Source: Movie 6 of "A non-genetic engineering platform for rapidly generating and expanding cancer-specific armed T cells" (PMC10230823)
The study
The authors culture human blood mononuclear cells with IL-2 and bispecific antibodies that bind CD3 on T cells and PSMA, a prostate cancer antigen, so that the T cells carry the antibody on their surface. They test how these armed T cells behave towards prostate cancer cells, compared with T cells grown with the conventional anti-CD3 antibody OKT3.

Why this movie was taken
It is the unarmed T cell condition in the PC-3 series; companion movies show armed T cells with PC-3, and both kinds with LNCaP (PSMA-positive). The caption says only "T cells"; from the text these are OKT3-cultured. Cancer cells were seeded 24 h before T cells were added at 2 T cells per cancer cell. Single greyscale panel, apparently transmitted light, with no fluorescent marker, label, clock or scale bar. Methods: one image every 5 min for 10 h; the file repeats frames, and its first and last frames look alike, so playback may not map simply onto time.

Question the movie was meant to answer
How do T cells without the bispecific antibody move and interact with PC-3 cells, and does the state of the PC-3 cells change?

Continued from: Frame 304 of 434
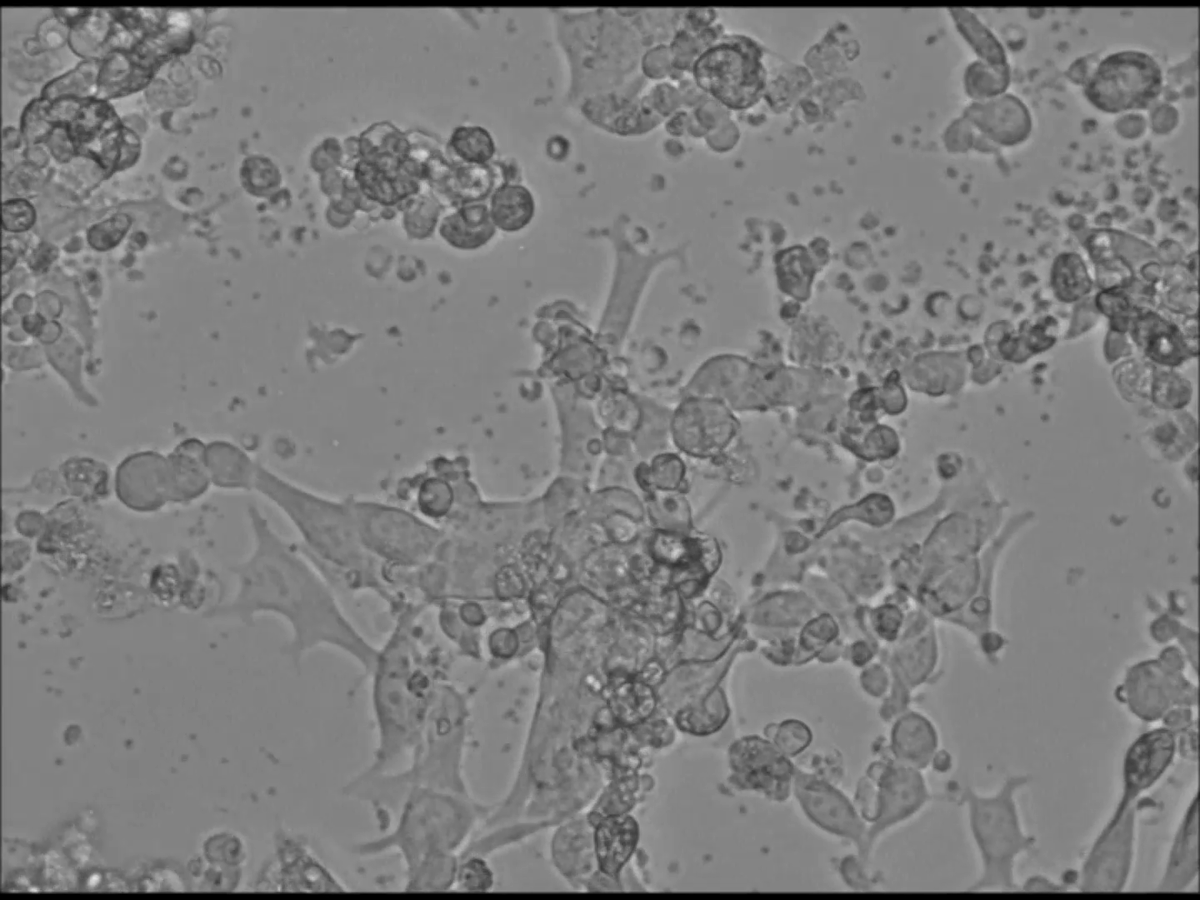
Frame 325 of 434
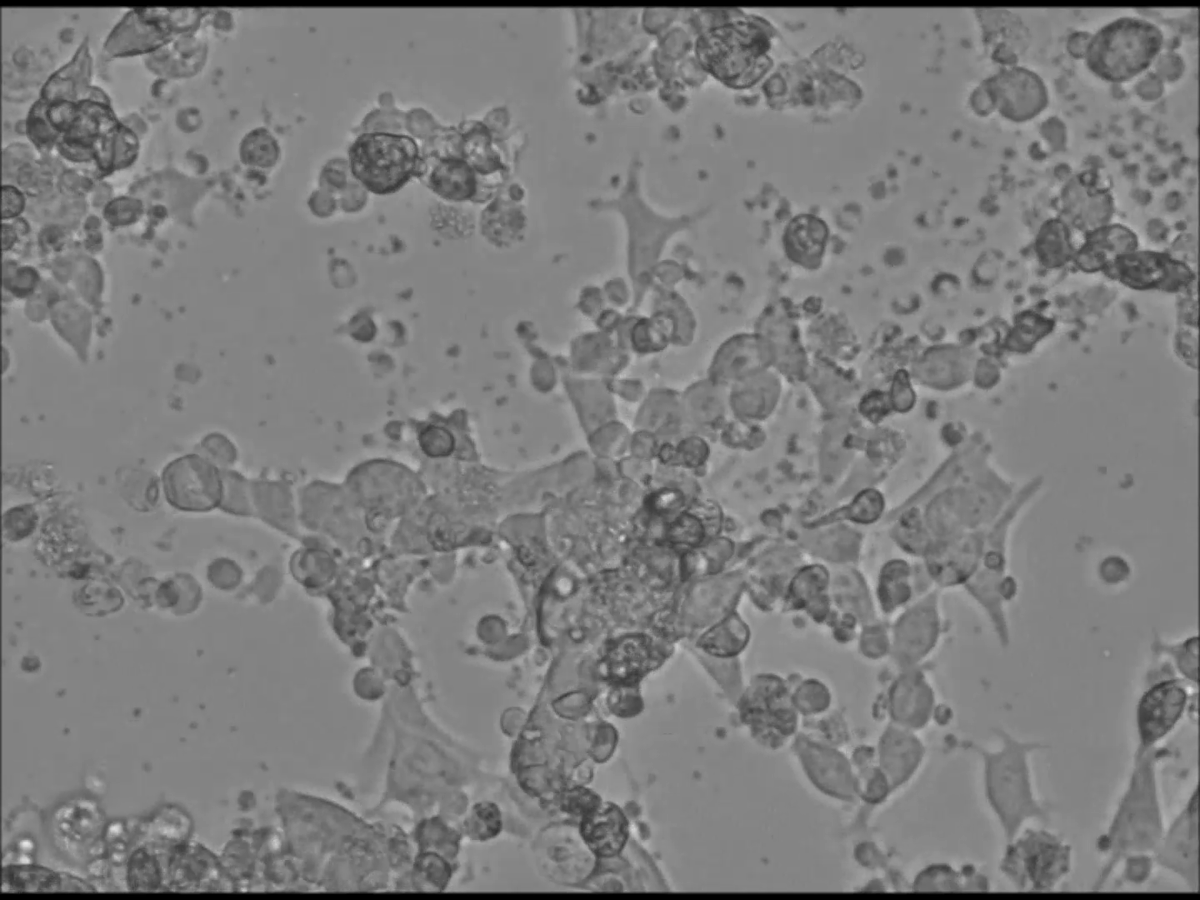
The cancer cell island is now losing its left and lower anchors as well as its attacked upper margin. The cell just below the broad spiky one on the left breaks first, turning within one step into a knot of blebs. The spiky cell stays spread a little longer, then narrows and disappears toward that knot, where T cells also lie. The long cell below the core then releases its far process and shortens into a rounded bulge beside T cells. Blebbing in the first cell favours apoptosis, perhaps from T cell attack, while the order suggests that losing a neighbour helped detach the second. No marker separates these causes.

The large round cell at the upper margin resolves into two smooth adjacent cells, so it was probably in mitosis, not dying. The T cell ring on the star-shaped cell loosens to show a compact body that does not regain its arms, while its forked neighbour, beside the same T cells, stays spread. The right-hand sheet also holds. Susceptibility still varies sharply from cell to cell.

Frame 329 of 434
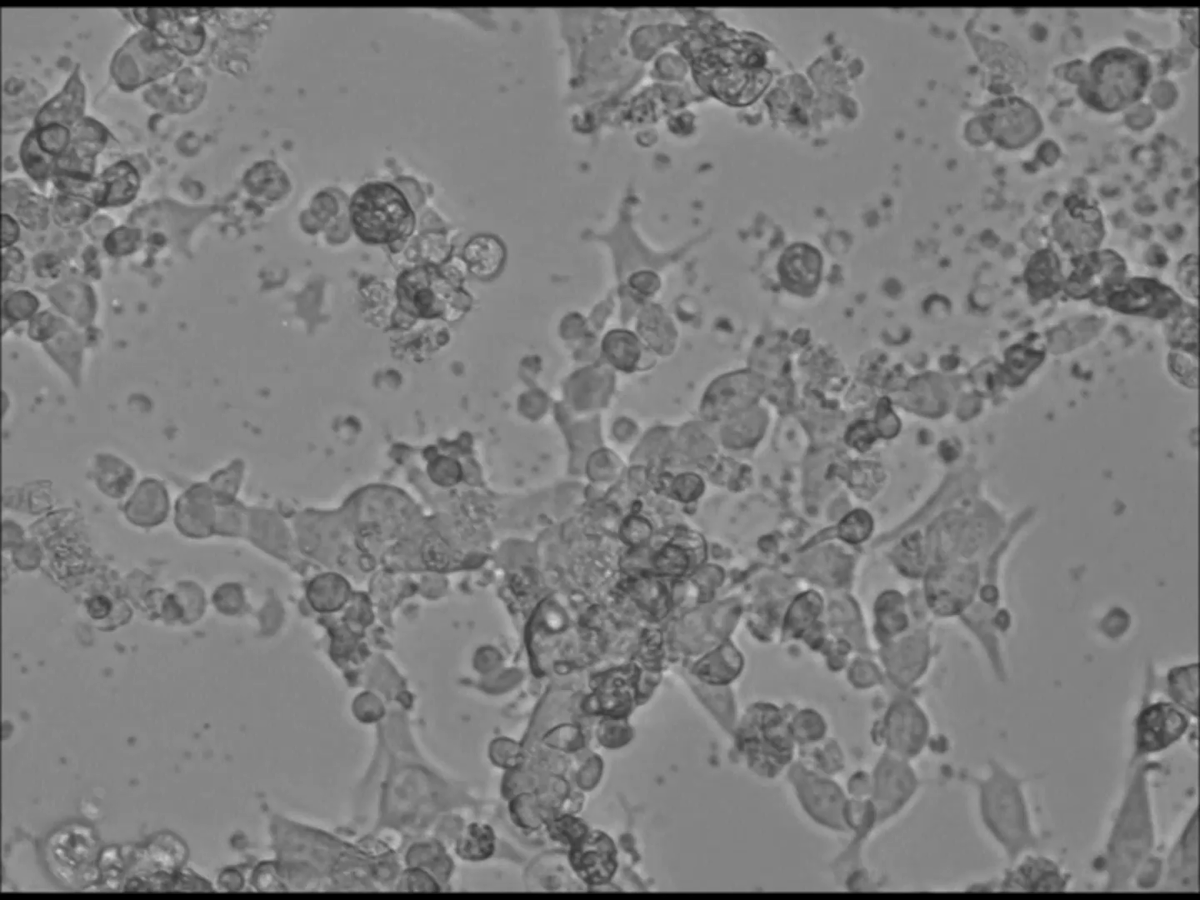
T cells remain motile and keep resampling cancer cells, but this single 5 min step brings no new collapse in the main island. The images hold still and then update once, so the order of changes is lost, and the whole field shifts together, which I discount. Against that shift, T cells have changed places on the granular core. One now lies on the body of the forked cell above the core, whose upper arms stay spread, again arguing against immediate killing after contact.

The floating cluster of rounded cancer cells and T cells has turned and loosened while staying together, as expected for cells that have lost anchorage to the dish but still cling to one another. At the far upper left, a spindle cell has lost its pointed end and become blunter, so adhesion loss probably continues there. The paired daughters and right-hand sheet persist, so susceptibility still looks uneven.

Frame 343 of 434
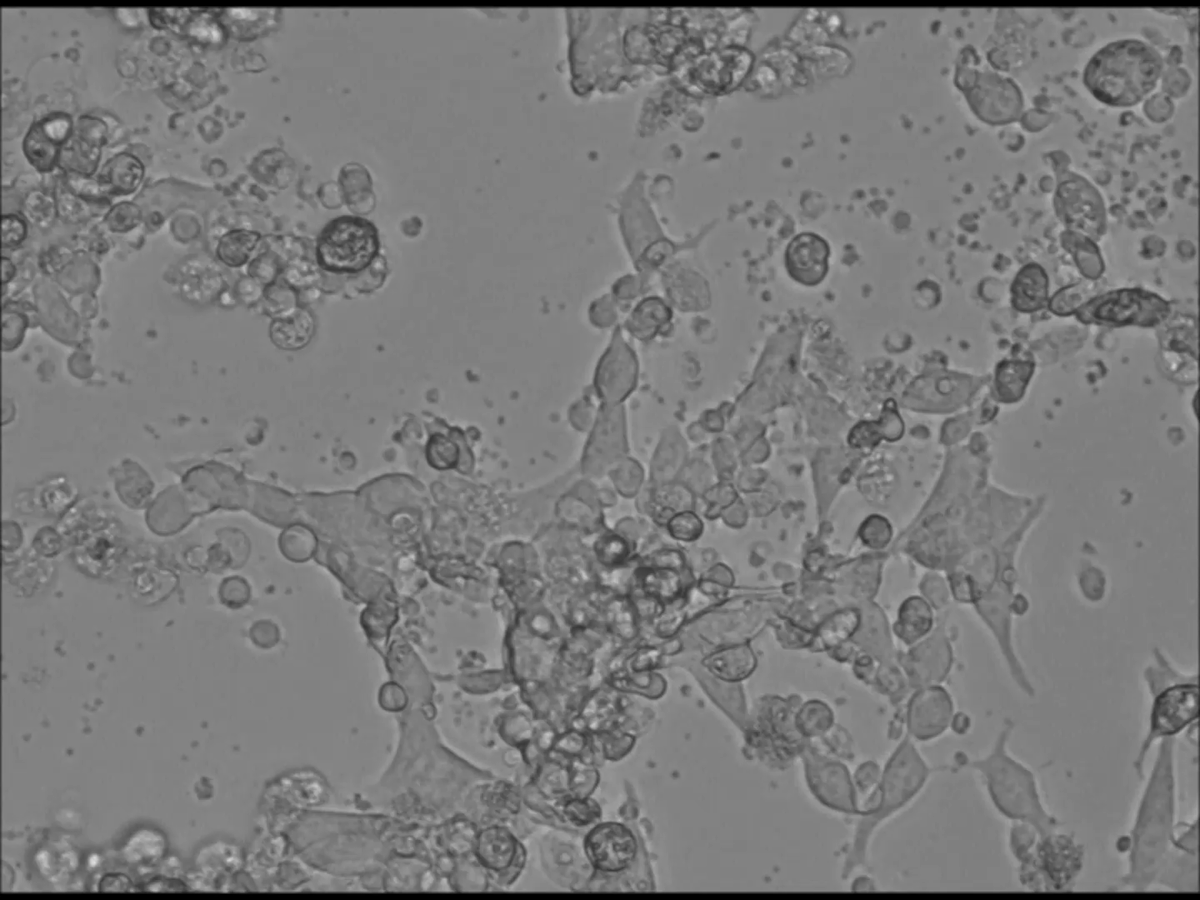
Recovery and loss of cancer cells continue side by side. The paired daughters at the island's upper margin no longer sit as two round cells, and flat, pointed cells occupy that region early in the interval, as expected if they re-adhered after mitosis. The right-hand sheet broadens and keeps its spiky edges. Below the left arm, where rounded bodies and T cells had gathered, a smooth process lengthens and rejoins the island to the spread cell beneath, so those lower anchors were not wholly lost.

Loss continues nearby. The arm's lower edge turns granular and ragged early and does not recover, probably a dying cell. The forked cell carrying a T cell holds its arms for most of the interval, then quickly loses one and narrows. At the far upper left, a pointed cell in a T cell-bearing clump abruptly fades in the last step to granular remains under a pale, swollen outline. Ballooning with loss of contrast is what a ruptured membrane would produce, so this cell probably died rather than merely retracting. Whether perforin pores or late apoptosis caused the rupture is not visible.

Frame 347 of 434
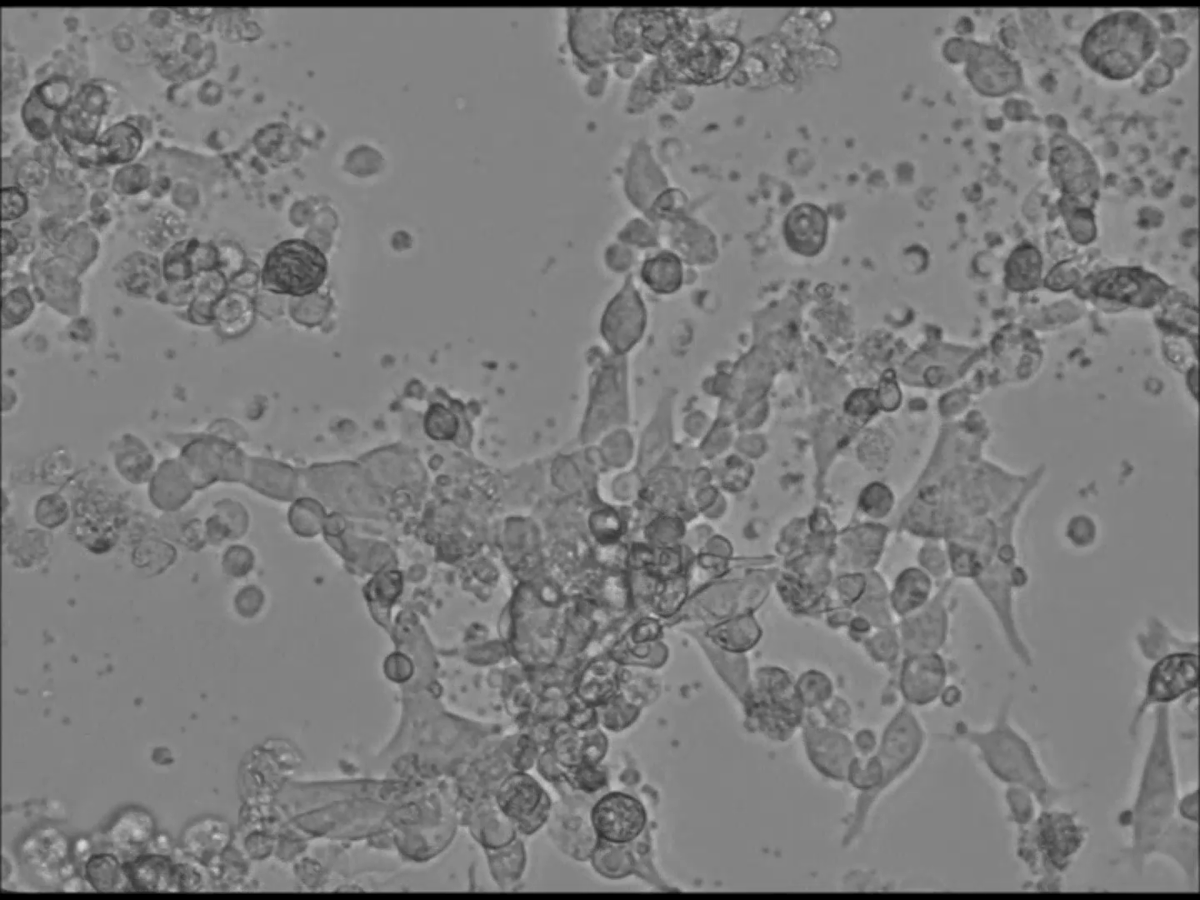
Injury now reaches the tissue linking the core to the right-hand sheet. At the sheet's core-facing edge, where cancer cells and small round cells overlapped, flat cytoplasm gives way within 5 min to a compact, knobbly mass. The neighbouring cancer cell's tip now ends at a clear gap beside it. Contraction with surface blebbing suggests the execution phase of apoptosis, in which caspases activate actomyosin and weaken adhesion, though without a death marker this remains inferred. Farther up, a dark, smooth rounded cell at the end of a spindle turns pale, granular and lobed in the same step, so it too is probably dying, perhaps with a leaking membrane, rather than dividing.

The earlier note that the right-hand sheet was holding now applies only to its main body, which stays flat and spiky beside the damage. The left arm's lower link persists as well. T cells have regrouped along a cancer cell above the core that remains spread, so contact still has mixed outcomes. T cell cytotoxicity and secondary detachment could both contribute to the new losses.

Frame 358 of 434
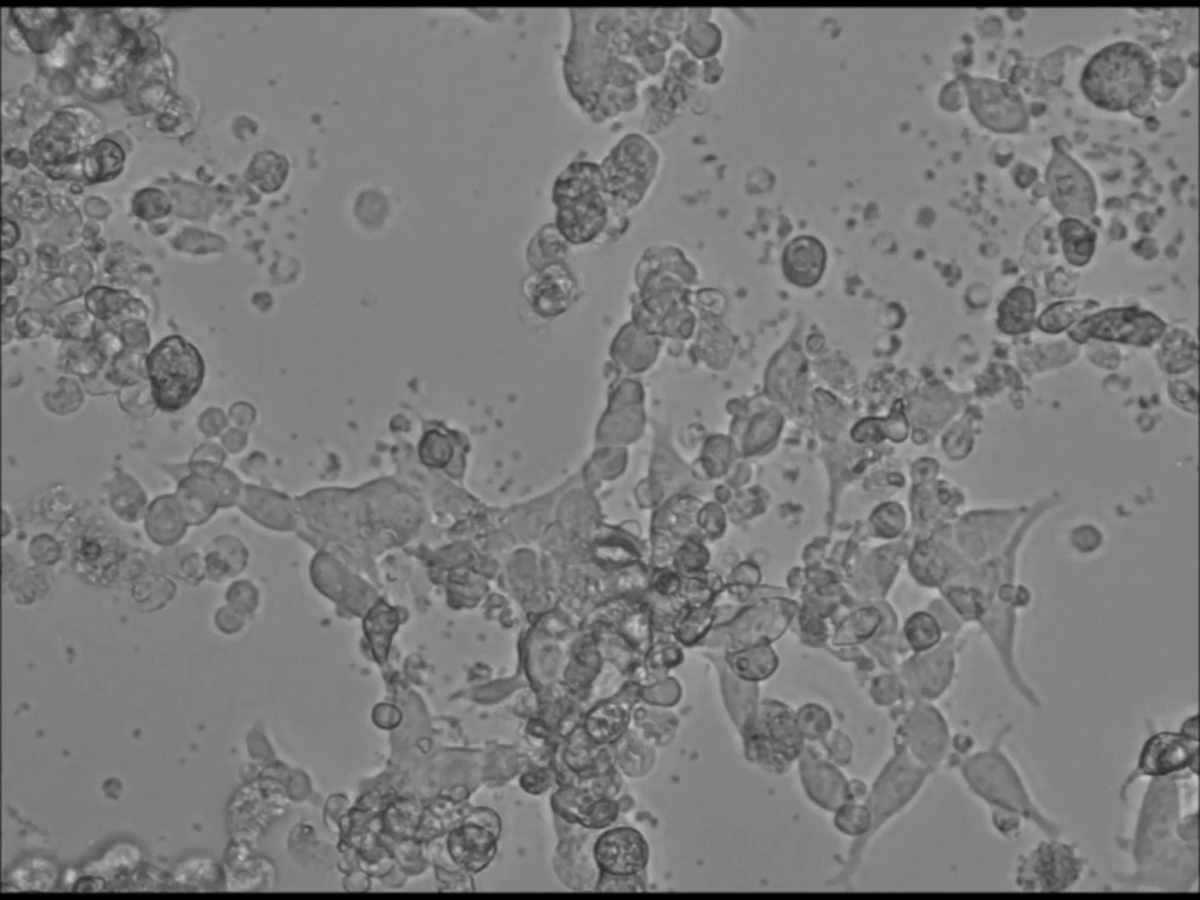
Cancer cells that tolerated T cells are now giving way, one above the core and one below it. In the chain above the core, which I last described as still spread, the end cell keeps its tapered shape with T cells beside it through most of the interval. In the last 5 min step it pulls in to a knobbly mass, and the cells behind it shorten. That again fits delayed apoptosis after contact, so the earlier spreading was not lasting resistance, although tension released along the chain could have pulled them in too. Below the left arm, a flat, elongated cancer cell collapses early into a cluster of rounded bodies and does not respread, while the arm's repaired link thins or breaks.

The right-hand sheet's main body is no longer intact: its upper part draws in late and rounded cells replace flat cytoplasm, though its spiky outer edge still holds. The floating cluster moves as one, and a new unanchored cluster appears in the gap above the chain, probably detached from the top group. Without a death marker, killing remains inferred.

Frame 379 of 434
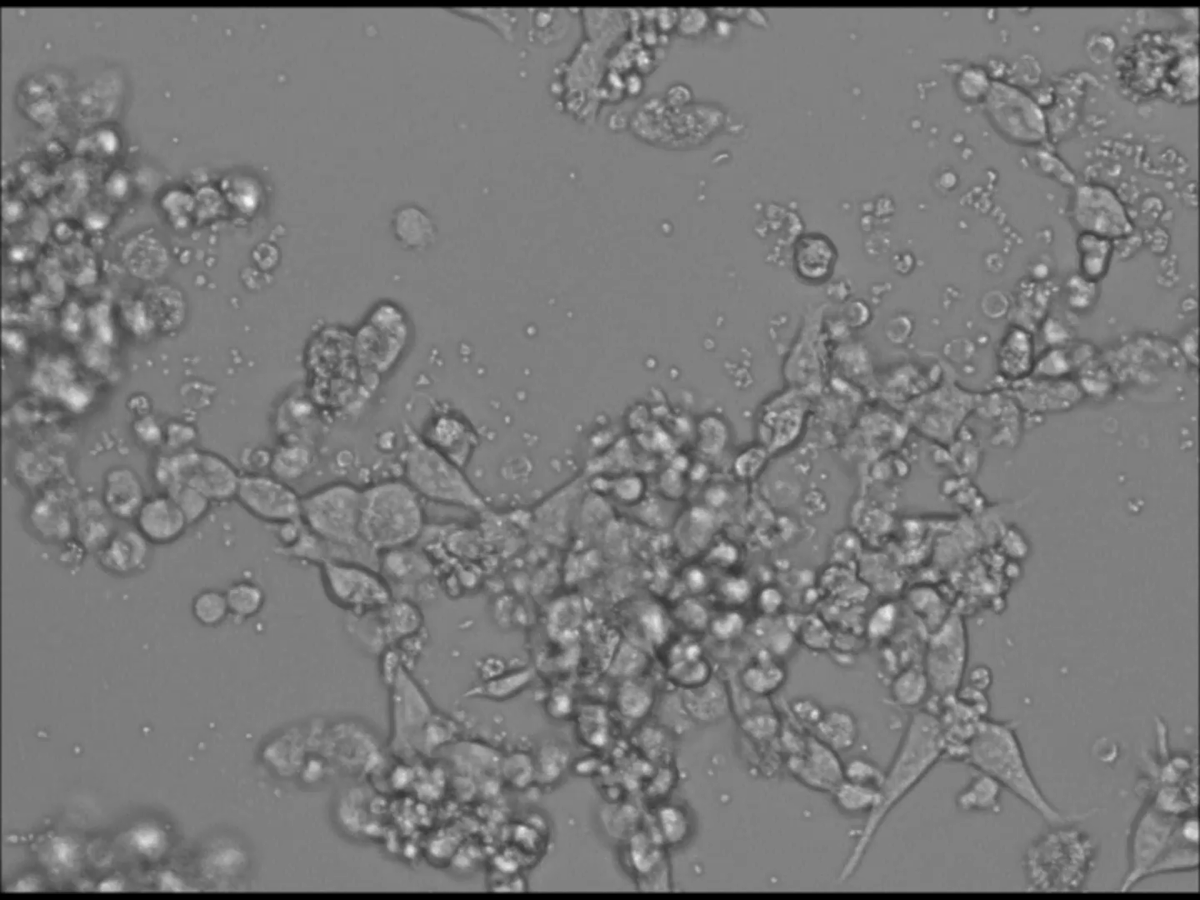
The last attachments of the chain above the core have failed, leaving the cancer cells there in an aggregate with T cells. The chain shortens steadily and folds onto the core's upper edge, as expected when cells lose grip on the dish but keep their junctions. Just beneath, flat core cytoplasm turns granular and lumpy early and does not recover, probably dying cells with T cells over them.

The right-hand sheet's spiky outer edge, which had held, stays spread through most of the interval, then rapidly contracts into granular clusters. The late focus change brightens rounded bodies, but cannot explain the loss of its long lower spike. A large rounded cell at the far upper right also breaks abruptly into lobes, favouring apoptosis over division.

Two spindles below the sheet keep their long processes, and a tapered cell bearing a rounded body beside the left arm stays spread. Thus loss remains uneven even this late; T cell killing and secondary detachment both fit.

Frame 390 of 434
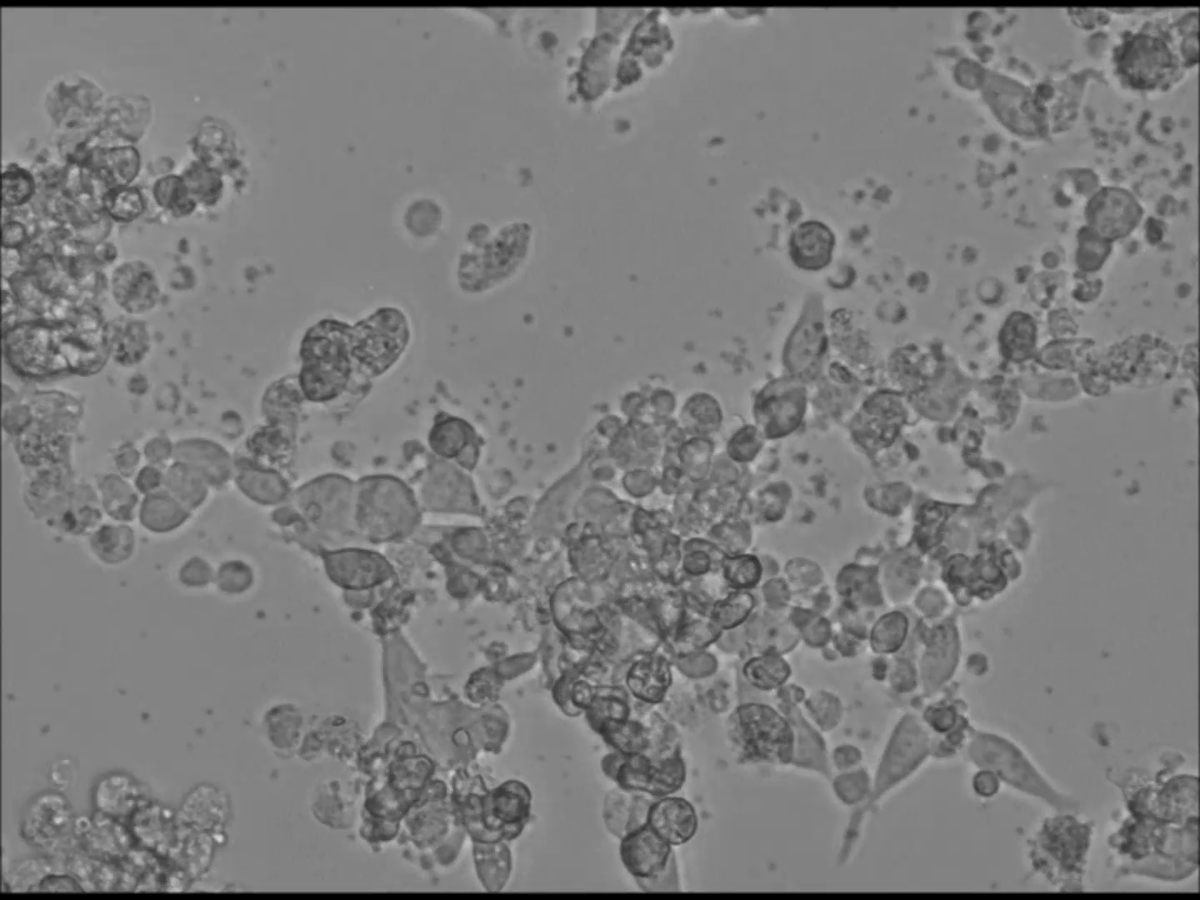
Cancer cells at the edges of the surviving network keep losing anchorage, while several near T cells still hold. At the far upper right, the spindle chain breaks early: its thin link disappears and the lower cell becomes a smooth ball against a smaller round cell. That could be detachment, early death or mitotic rounding. At the lower right edge, a spiky cell bearing T cells quickly contracts into a rounded cluster, the same contact-then-collapse pattern. A granular, already detached cell drifts free below the top group, showing that rounded cells can move without crawling.

The focal plane changes sharply early on, so the core's newly outlined bodies are not evidence of fresh swelling or blebbing. Its tapered left margin still holds. The two spindles below the right-hand sheet remain elongated, but the left one's tail becomes narrow and kinked, probably weakening adhesion. Late loss therefore remains uneven, and T cell killing is still inferred.

